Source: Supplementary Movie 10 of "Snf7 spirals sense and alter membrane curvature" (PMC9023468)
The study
The authors use high-speed atomic force microscopy (HS-AFM) to film purified budding yeast Snf7, the main protein of the ESCRT-III membrane-remodelling system, on artificial lipid bilayers. They compare flat rigid, nanopatterned and soft supports. There are no cells.

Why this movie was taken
It belongs to the soft-support experiments. A DOPC/DOPS (6:4) bilayer lies on a PDMS film about 10 µm thick, and Snf7 is added to the fluid at about 3 µM; no other ESCRT-III protein is mentioned for this movie. There is no fluorescent label: the image is surface topography, and the brown-to-yellow colours presumably run from low to high (no colour scale is given). Two panels show the same area with the same clock; the right looks like a smoothed version of the left, but the paper does not explain the layout. The printed clock runs from 0 to 478 s, about 1 s per frame; whether 0 is the moment of Snf7 addition is not stated. Scale bar 200 nm. The bright object at the bottom right of the first frame is not identified.

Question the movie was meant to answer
What, if anything, changes on the soft-supported membrane surface over time in the presence of Snf7, where and when?

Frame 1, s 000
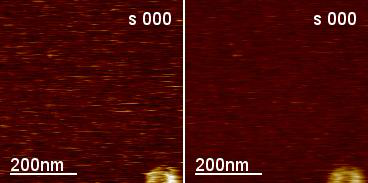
Snf7 is the main filament-forming subunit of ESCRT-III, the machinery that bends and cuts membranes from the inside of their necks, as in multivesicular body formation. In other work, soluble Snf7 monomers open as they bind negatively charged membrane, held by basic residues and an N-terminal anchor, then polymerise into curved filaments that wind into flat spirals. Those spirals are proposed to store elastic energy like a wound spring, which could buckle the membrane if the membrane is free to yield. Here DOPS supplies the negative charge, and the PDMS support is compliant, so the experiment asks whether Snf7 alone can reshape a bilayer that a rigid support would hold flat. No Vps4 or other ESCRT-III partner is mentioned, so active disassembly or remodelling by them is not expected.

At clock zero most of the bilayer is flat and carries no resolvable filaments, rings or spirals. The short streaks last single scan lines and largely vanish in the smoother panel, so they are probably noise, though fast-diffusing Snf7 would also be unresolved. One raised structure, roughly 90 nm wide with a slightly lower centre, is cut off by the lower edge. It could be an early Snf7 assembly, a membrane bulge or an adhering vesicle; height alone cannot separate these.

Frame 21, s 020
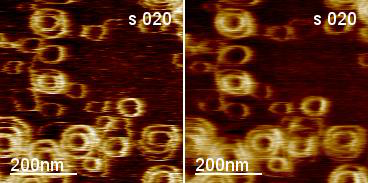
Snf7 is now nucleating and polymerising on the bilayer. The membrane stays almost bare for the first few seconds, then isolated rings about 70 nm wide appear by 7 s, and assembly accelerates after 10 s. At 13 s a thin open filament appears on the left, and both of its ends then curl: by 18–20 s the lower end has wound into a compact, multi-turn spiral about 100 nm across, while the upper end has closed into a thin, hollow ring about 75 nm wide. One flexible, curved filament can therefore found two assemblies, joined at first by a strand; paired spirals also appear in the same study's other films. Some early rings barely grow, perhaps because they closed and lack a free end.

New rings often arise beside existing assemblies, some joined by thin strands, so growing or broken filaments probably seed neighbours, as described for Snf7 in other work. The lower membrane is crowded, while a patch toward the right remains open.

The edge structure seen at the start now shows concentric turns, making a Snf7 spiral likelier than a vesicle. Buckling is not evident; dark surrounds may be line-levelling artefacts.

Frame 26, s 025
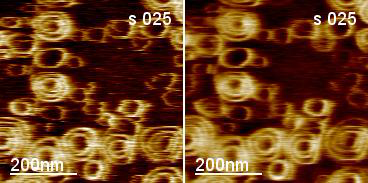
Snf7 is still polymerising in two ways: established spirals add turns while new, smaller rings form beside them. The left-hand spiral that had just wound up broadens from roughly 105 to 120 nm and gains an outer turn. The large spiral at the right also widens, its outer strands looking looser than its core. Their centres stay open, so monomers probably join an outer filament end, though added inner turns may be unresolved.

The hollow ring between the two left spirals barely thickens, yet a small ring appears against its side at 24 s. That fits seeding from a broken or branching strand, but capture of a filament from solution cannot be excluded. A row of linked rings extends across the upper membrane, and by 24–25 s faint curved filaments enter the open patch near the right edge. At lower left, a thin loop appears as a smaller, brighter ring within about a second, perhaps by tightening or being replaced. Clear membrane buckling is still absent.

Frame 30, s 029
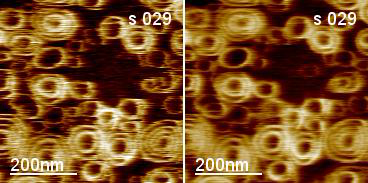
Snf7 keeps polymerising, and loose filaments are now maturing into spirals within seconds. In the upper row, a faint loop becomes a bright ring by 27 s and a thick-walled spiral about 95 nm wide by 29 s. Near the right edge, wandering filaments gather into an oval with curled interior strands, probably because intrinsic curvature coils each filament as subunits add.

The broad left-hand spiral barely widens, although its outermost turn separates more clearly from the core. Strands at its side resolve into an attached ring at 26 s that persists, supporting local seeding. The hollow ring above remains thin-walled, consistent with closure and no free end.

The lower-left ring reopens as a larger, thin loop at 26 s, so my suggested tightening was not lasting; flexible fluctuation or unstable imaging is likelier. The central open patch stays largely bare. The upper-left spiral's core now looks filled and raised, but added inner turns could explain this as well as early membrane bulging.

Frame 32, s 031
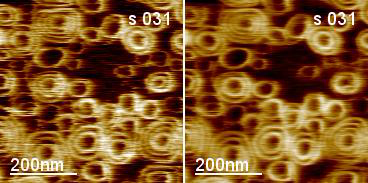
Snf7 keeps nucleating new rings while loose filaments order into spirals. At 30 s an isolated thin ring, roughly 60 nm at its widest, appears in the bare central patch and persists at 31 s. With no visible strand linking it to a neighbour, it probably nucleated de novo or landed as a short oligomer, so seeding from existing spirals is not the only route. The smoother panel hints at it already at 29 s, so that panel probably averages neighbouring frames and should not be used for timing.

Near the right edge, the oval with tangled strands becomes a thick-walled, multi-turn spiral within a second, as expected if intrinsic curvature drives coiling. In the lower cluster, strands beside one ring become a compact ring at 30 s that opens wider by 31 s, fitting local seeding.

The upper-left spiral widens from about 120 to 160 nm by gaining loose outer turns. Its core now looks less raised, weakening my suggestion of an early bulge.

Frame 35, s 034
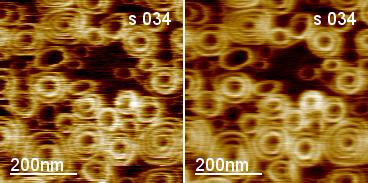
Snf7 is both coiling loose strands into new rings and adding turns to spirals near the open patch. Between the two right-hand spirals, thin loops lose their outline at 32 s, and a compact ring about 45–50 nm wide takes their place by 33 s and persists. Filament curvature probably drives this coiling, although the rapid switch could also be replacement. Both neighbouring spirals broaden modestly, with a looser outer turn now separating from the upper one's core.

The lone ring in the bare patch stays thin-walled, consistent with closure. Faint strands appear between it and the adjacent spiral from 32 s, so it may be becoming linked after forming alone.

The ring beside the left spiral flattens into an oval over 33–34 s, showing how flexible a thin Snf7 ring is. In the crowded lower cluster, one ring's centre fills and brightens from 33 s; an added inner turn, overlapping filaments or local membrane lift could explain it, so buckling remains unproven.

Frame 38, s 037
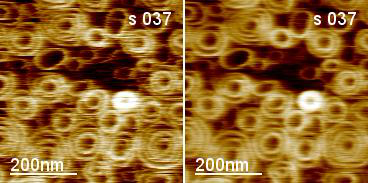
One Snf7 ring at the edge of the crowded lower cluster is now rising well above its neighbours, the first good candidate for Snf7-driven buckling. Its height increases stepwise: at 34 s only the side touching the adjacent ring stands out, by 35 s the whole rim is raised, and by 36–37 s it saturates the height scale. It also widens from about 65 to 80 nm, and its lower centre nearly fills in. Surrounding rings stay low, so a general imaging shift is unlikely.

Coiled Snf7 may be releasing elastic stress by lifting the compliant bilayer, perhaps helped by crowding. A second Snf7 layer or an overlapping neighbour could also add height, and topography cannot show whether the membrane beneath has moved.

The lone ring remains thin-walled, supporting closure. At 37 s a faint strand crosses the upper part of the bare patch, possibly a new filament, but one frame is not enough to be sure.

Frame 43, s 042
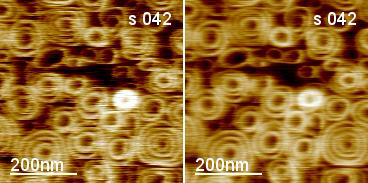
Snf7 keeps colonising the remaining bare membrane, while the raised ring has stopped growing but does not relax. That ring stays above the height scale at about 80 nm wide in every second. Its central dip opens at 38 s, then nearly fills again. This stability rules out a brief scanning glitch and fits a buckle held up by the coiled filament, though a second Snf7 layer or an adhering particle would look the same. No neighbour follows, so crowding alone is apparently not enough.

The strand at 37 s was probably a real filament: thin loops take shape along the upper edge of the bare patch from 39–40 s, and by 42 s two rings about 45–50 nm wide lie there. Below the patch, a flattened loop rounds into a thicker ring by 39 s and stays, as curvature-driven coiling would predict. In the lower cluster, an oval with tangled strands becomes a compact round ring at 38 s. The lone ring remains thin-walled, again consistent with closure.

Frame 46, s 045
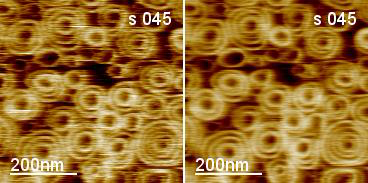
The raised Snf7 ring has dropped back to nearly its neighbours' level, so its extra height was reversible. It falls below saturation within a second, at 43 s, and by 45 s it is an open-centred spiral in the same place, widened from about 80 to 95–100 nm with an added outer turn. The filament stays while the height goes. That fits a buckle relaxing flat, perhaps pushed down by the tip or pulled by new outer turns, but loss of a second Snf7 layer or an adhering particle would look similar. My earlier view of a stably held buckle was too strong: the lift lasted only about 7 s.

Elsewhere, polymerisation continues. The spiral to the right of the bare patch trades its bright core for several concentric turns, as expected if its filament keeps adding subunits. The faint ring at the patch's right edge becomes sharply defined at 44 s, with strands beside it, and the patch narrows.

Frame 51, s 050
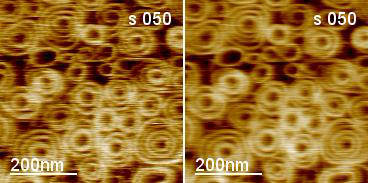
Snf7 is now filling the last bare membrane, partly by moving small rings into it. The ring at the patch's right edge resolves from a blurred loop into a clear circle about 45 nm wide by 49 s, and ends up some 20 nm further into the gap, after allowing for image drift. On the opposite side, a squashed oval beside the left spiral rounds up by 48 s and separates slightly from its neighbour. Small assemblies therefore probably slide on the fluid bilayer, pushed by growing neighbours, although replacement by new rings between scans is possible. By 49–50 s, loose strands bridge the right-hand ring and the spiral beside it.

The large spiral at lower right keeps its width of about 135–140 nm, so crowding may now limit its outward growth. Below it, the first spiral of the movie looks flattened against the lower edge: by 48–50 s its open centre has become a slit, which fits pressure from the large spiral, though part of it is cut off. The hollow ring stays thin-walled, consistent with closure. No spiral in the lower cluster shows another distinct, lasting lift like the one that collapsed at 43 s, so buckling remains unproven.

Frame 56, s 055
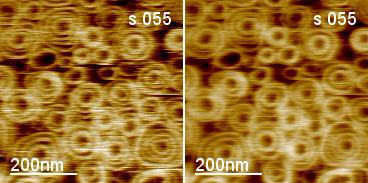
Snf7 is now mostly thickening and ordering the assemblies it already has, with little new seeding. The two small loops on the upper edge of the bare patch mature one after the other: the right one has a firmer rim by 52–53 s, and by 55 s both are compact, thick-walled rings about 55 nm wide. Added turns are the likely cause, though a higher rim could look the same. The ring in the gap beside them and the larger hollow ring stay thin-walled, so access to monomers alone does not decide growth; a free filament end probably matters.

The spiral to the right of the patch gathers its loose side strands into clear concentric turns, reaching about 115 nm by 54 s. The large lower-right spiral keeps its width, but its outer turns look straighter where neighbours press against it, as expected when flexible spirals pack together; this supports crowding as the limit. No assembly shows a sustained lift, so crowding has not yet produced clear buckling.

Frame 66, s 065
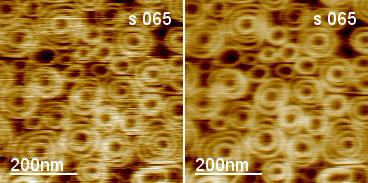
Snf7 is filling the last bare strips by coiling loose strands into new rings, and growth there displaces rings that have stalled. Beside the thin ring in the former bare patch, a faint loop tightens into a distinct ring by 58 s. It persists, fluctuates between round and oval, and reaches roughly 55 nm with a thicker wall by 65 s. Meanwhile the thin ring shifts about 15 nm away from it, after allowing for drift, without gaining a visible turn. This supports small closed assemblies sliding on fluid bilayer under pressure from growing neighbours. At lower left, another small ring appears in a bare pocket at 58 s and remains, so my remark that seeding had nearly stopped was premature.

The spiral below the new ring orders into clearer concentric turns. The large lower-right spiral's flattened outer turns become hard to follow from about 62 s and it looks narrower; it may be losing outer filament to neighbours, though poor tracking could hide it. No assembly stays lifted, so buckling remains unproven.

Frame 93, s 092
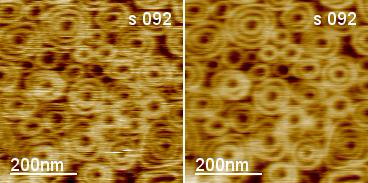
Snf7 has nearly run out of bare membrane, so growth is now a contest: spirals at the upper edge add turns while small rings between them are squeezed. The large upper-left spiral widens from roughly 115 to 145 nm with clear concentric turns, and the assembly to its right orders from a blurred ring into a spiral by about 83 s. The compact ring below them fades and shrinks, as compression or loss of subunits would predict.

The lower-left ring that nucleated at 58 s thickens to about 70 nm, so late starters can still grow. Two rings that had stayed hollow now change: the larger one above the left spiral loses its deep centre from about 66 to 77 s and shows a strand inside, and the thin ring beside that spiral fills in between 85 and 90 s. Added inner turns are likely, so hollow rings are not all permanently closed.

The large lower-right spiral's side strand runs nearly straight against its neighbour from 70 s onward. Crowding thus probably flattens outer turns, making my suggestion of filament loss less likely. The broad left-hand spiral starts to stand above its neighbours from about 88 s; too little of this has been seen to tell membrane lift from tighter packing.

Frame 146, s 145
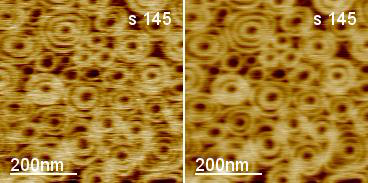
Snf7 now covers nearly all the bilayer and has slowed sharply: over 53 s most assemblies keep their neighbours, and local rearrangement exceeds new growth. Free membrane, rather than monomer supply, is probably limiting.

The broad left-hand spiral has become the tallest assembly around it. Its rise levels off by about 100 s and then holds, its separate inner and outer turns merge into a smooth plateau by 136 s, and its mean width stays near 100 nm with an open centre. Outward growth therefore does not explain the height; trapped elastic stress lifting the soft-supported membrane, tighter packing or overlapping Snf7 could.

Between 127 and 136 s the ring left of the large right-hand spiral rounds up and slides about 15 nm, after allowing for drift, as the bare crevice below it closes. This supports small assemblies gliding on fluid lipid. The adjoining thin ring stays open and flattened, while the spiral below them shows clearer concentric turns.

Under the upper-left spiral, a faint ring sharpens by 110 s and joins two small rings that survive the squeeze, so compression explains the earlier fading better than subunit loss.

The lower-left cluster carries a raised patch with no clear ring from 110 to 136 s, softer by 145 s. Overlapping filaments or shallow membrane lift could cause it; neither feature rises like the 37 s candidate, so buckling remains unproven.

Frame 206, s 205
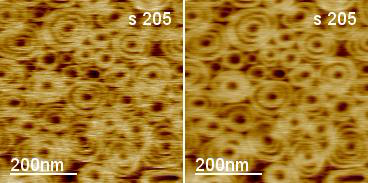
Snf7 has settled into a jammed carpet: over this minute almost every assembly keeps its place and neighbours, and turns gain or lose order rather than being added. The spiral to the right of the broad left-hand spiral shows its outer turn sharply again from about 175 s, but at the same radius as at 130 s, so it stays about 115–120 nm wide. The next spiral to its right loses its distinct outer turn by about 190 s. Shifting side pressure would explain both, although filament transfer between them cannot be excluded.

The small triangular gap at upper right stays bare throughout, although Snf7 has covered most of its surroundings. It is probably too narrow for another curved ring, which refines my view that free membrane is limiting.

Next to the large lower-right spiral, its left-hand neighbour loses its open centre: the central pit becomes shallower between about 150 and 175 s and stays so, without clear widening. An added or disordered inner turn could fill it, as could lift of the innermost turn. In the same study's film of a single spiral, described as reversible out-of-plane transitions of the inner turn, the centre also switches between filled and open, but within seconds; the slow change here fits that less well.

The broad left-hand spiral sinks slightly but remains clearly above its neighbours. Neither change establishes buckling.

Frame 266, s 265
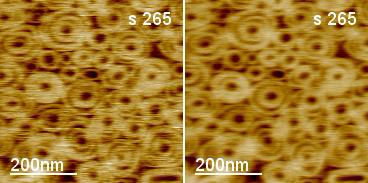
Snf7's jammed carpet keeps its layout over this minute, but one spiral changes height more than width, which makes shallow lifting of the soft-supported membrane worth reconsidering. The upper-right spiral keeps distinct turns until about 245 s. Its body and its centre then rise together from about 250 to 264 s, its turns blur, and its central pit becomes clearly shallower by 265 s, while its outline hardly grows. Trapped elastic stress could lift the whole coil, but tighter packing, overlapping Snf7 or uneven tip tracking could also produce this, so buckling remains unproven.

The broad left-hand spiral, by contrast, simply stays at its raised level as a smooth plateau with an open centre. It has held that height since about 100 s without outward growth, so whatever lifts or thickens it is long-lived.

Beside the large upper-left spiral, a small ring's centre deepens and widens by 255–265 s, perhaps through loss or rearrangement of an inner turn. The triangular gap at upper right stays bare, consistent with geometry blocking new rings there.

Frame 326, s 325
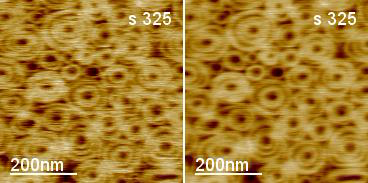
Snf7's carpet still keeps its layout, but loose filaments are being sorted into tighter spirals, so the jam is not a frozen state. Beneath the broad left-hand spiral, strands that filled the crevice give way to a small bare pocket by 295 s, while the spiral below gains clearer concentric turns by 305 s. Filament is probably being drawn into that spiral, though shedding into solution cannot be excluded.

The small ring to the right of the broad spiral sharpens into a separate circle about 45 nm wide by 325 s, and the flattened thin ring beside it rounds up from about 305 s. Local relief of compression would explain both. Near the lower edge, the spiral whose centre filled earlier shows distinct turns again from about 295 s, and its centre partly reopens by 325 s, so that filling was reversible.

The broad left-hand spiral stays raised throughout without widening, which argues against a brief tracking error. The upper-right one shows its turns again by 315 s, so its smoothing was reversible. The large upper-left spiral now follows: from about 315 s it stands higher, and its inner turns merge at constant width. Height changes thus visit different spirals in turn; shallow lifting remains possible but unproven.

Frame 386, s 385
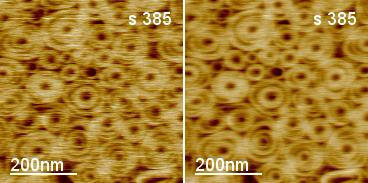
Snf7's carpet is still sorting loose filament into spirals, most clearly in the lower-left cluster. The raised patch there loses about a third of its extra height after about 350 s, while the spiral to its right becomes a clear multi-turn spiral by 375–385 s and the one to its left keeps broad concentric turns. Disordered or overlapping filaments drawn into these neighbours would explain that, making membrane lift a weaker reading of this patch. The spiral beneath the broad left-hand one loses the outer turns it had gained by 305 s, and the crevice above it lengthens, so such gains are reversible; filament may pass to neighbours or return to solution.

The broad spiral stays raised but becomes rounder, its long axis shrinking from roughly 118 to 106 nm, as tighter coiling or relieved side pressure would predict; shallow lift remains unproven. The upper-left spiral also keeps its extra height.

At the lower-right edge, the flattened first spiral still surrounds its slit, and its wall grows more prominent by 375–385 s. Tighter squeezing or local lift could raise it, but it is cut off.

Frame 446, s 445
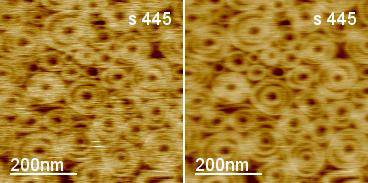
Snf7's carpet still keeps its layout, and its filaments gain and lose order locally rather than settling into ever tighter coils. In the lower-left cluster, the multi-turn spiral that sharpened by 385 s loses most of its distinct turns by 425 s, so that sorting was also reversible. The right-hand spiral below the triangular gap keeps its outer turn at the same radius, about 110–120 nm wide; the turn only dims around 425 s and returns by 445 s, while the central pit becomes shallower. Shifting side pressure or an added inner turn could explain this better than outward growth.

The broad left-hand spiral remains raised, but its centre becomes shallower from about 425 s with little change in width. Added inner turns or tighter coiling could do this without lifting the membrane, although shallow doming would look similar. A small ring below the upper-left spiral likewise brightens with a shallow centre.

At the lower-right edge, the wall of the flattened first spiral fades by 445 s, so its extra prominence was temporary.

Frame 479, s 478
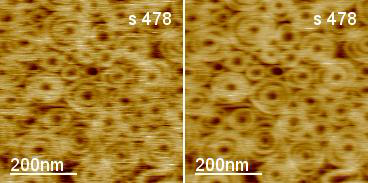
Snf7's carpet is still exchanging order locally while its layout, including its last bare gap, stays as it was. The triangular gap at upper right keeps about the same bare area and width as over the previous minutes, even though concentric turns of a spiral at the image edge are distinct beside it. A curved filament apparently cannot bend into such a small corner, which supports geometry as the barrier.

Beneath the broad left-hand spiral, the crevice thins and the spiral below it regains a clear outer turn by 472–478 s. The spiral to the right keeps a raised outer arc on its crevice-facing side from about 450 s, suggesting uneven packing. Under the upper-left spiral, the smallest ring's centre fades after 467 s, through compression or disassembly.

The broad spiral stays raised without widening and keeps an open centre. Over the movie, Snf7 alone builds a crowded, flexible spiral carpet with local height changes, but topography does not prove that the membrane buckled beneath it.

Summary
Snf7 subunits probably bind the DOPS-containing bilayer and polymerise into flexible, intrinsically curved filaments that coil into rings and spirals. The membrane is nearly bare at 0 s, apart from one edge structure that later shows concentric turns. Isolated rings appear by 7 s, and assembly accelerates after 10 s. From 13 to 20 s one open filament curls at both ends, giving a spiral and a hollow ring. By 34 s spirals crowd around a remaining open patch; by 55 s little bare membrane is left. New rings arise mostly beside existing assemblies, but one appears alone at 30 s, so both local seeding and independent nucleation or landing are likely. Small rings shift and change shape as neighbours grow, suggesting that they slide on fluid lipid, and the first spiral is flattened at the lower edge by about 50 s. One ring rises above its neighbours from 34 to 42 s, then drops by 43–45 s. From about 145 s to 478 s Snf7 forms a jammed carpet: most assemblies keep their neighbours, while turns gain and lose order locally and some spirals change height.

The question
The movie answers partly. It shows clearly that Snf7 turns a nearly bare surface into a crowded spiral carpet: compare 0, 34 and 55 s. The low-lying, uncovered share falls from roughly 60% at 20 s to about 7% at 55 s. After about 145 s, local rearrangement dominates (205 and 478 s). It does not clearly show whether the soft membrane deforms. The best candidates are the ring lifted at 34–42 s in the crowded lower cluster; the broad left-hand spiral, raised from about 100 s to the end; and the upper-right spiral, whose body and centre rise together at 250–265 s. A second Snf7 layer, overlapping filaments or tighter packing could look the same. In the same study's film on a flat, rigid support, a local patch of the Snf7 layer also rises and sinks over about a minute, so a height change alone cannot be assigned to softness.

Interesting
First, the lower-cluster ring's lift reversed within about 10 s while its filament stayed and gained a turn. This could be a transient buckle; I am unsure. Varying tip force and support stiffness, with simultaneous fluorescence of lipid and Snf7, could separate it from a second layer.

Second, some thin rings stall beside bare membrane while neighbours grow, although two hollow rings later partly fill (66–90 s). This suggests that growth needs a free filament end; I am moderately confident. Adding labelled Snf7 late, or breaking rings with the tip and watching for renewed growth, would test it.

Third, the jammed carpet stays dynamic: turns blur and return, often at the same radius (130, 145 and 205 s), and one spiral's centre fills by 175 s and partly reopens by 325 s. The changes look real, but filament exchange, return to solution, shifting side pressure and lift of inner turns are not separated. Washing out free Snf7 and tracking two-colour Snf7 at single-spiral resolution would distinguish them.

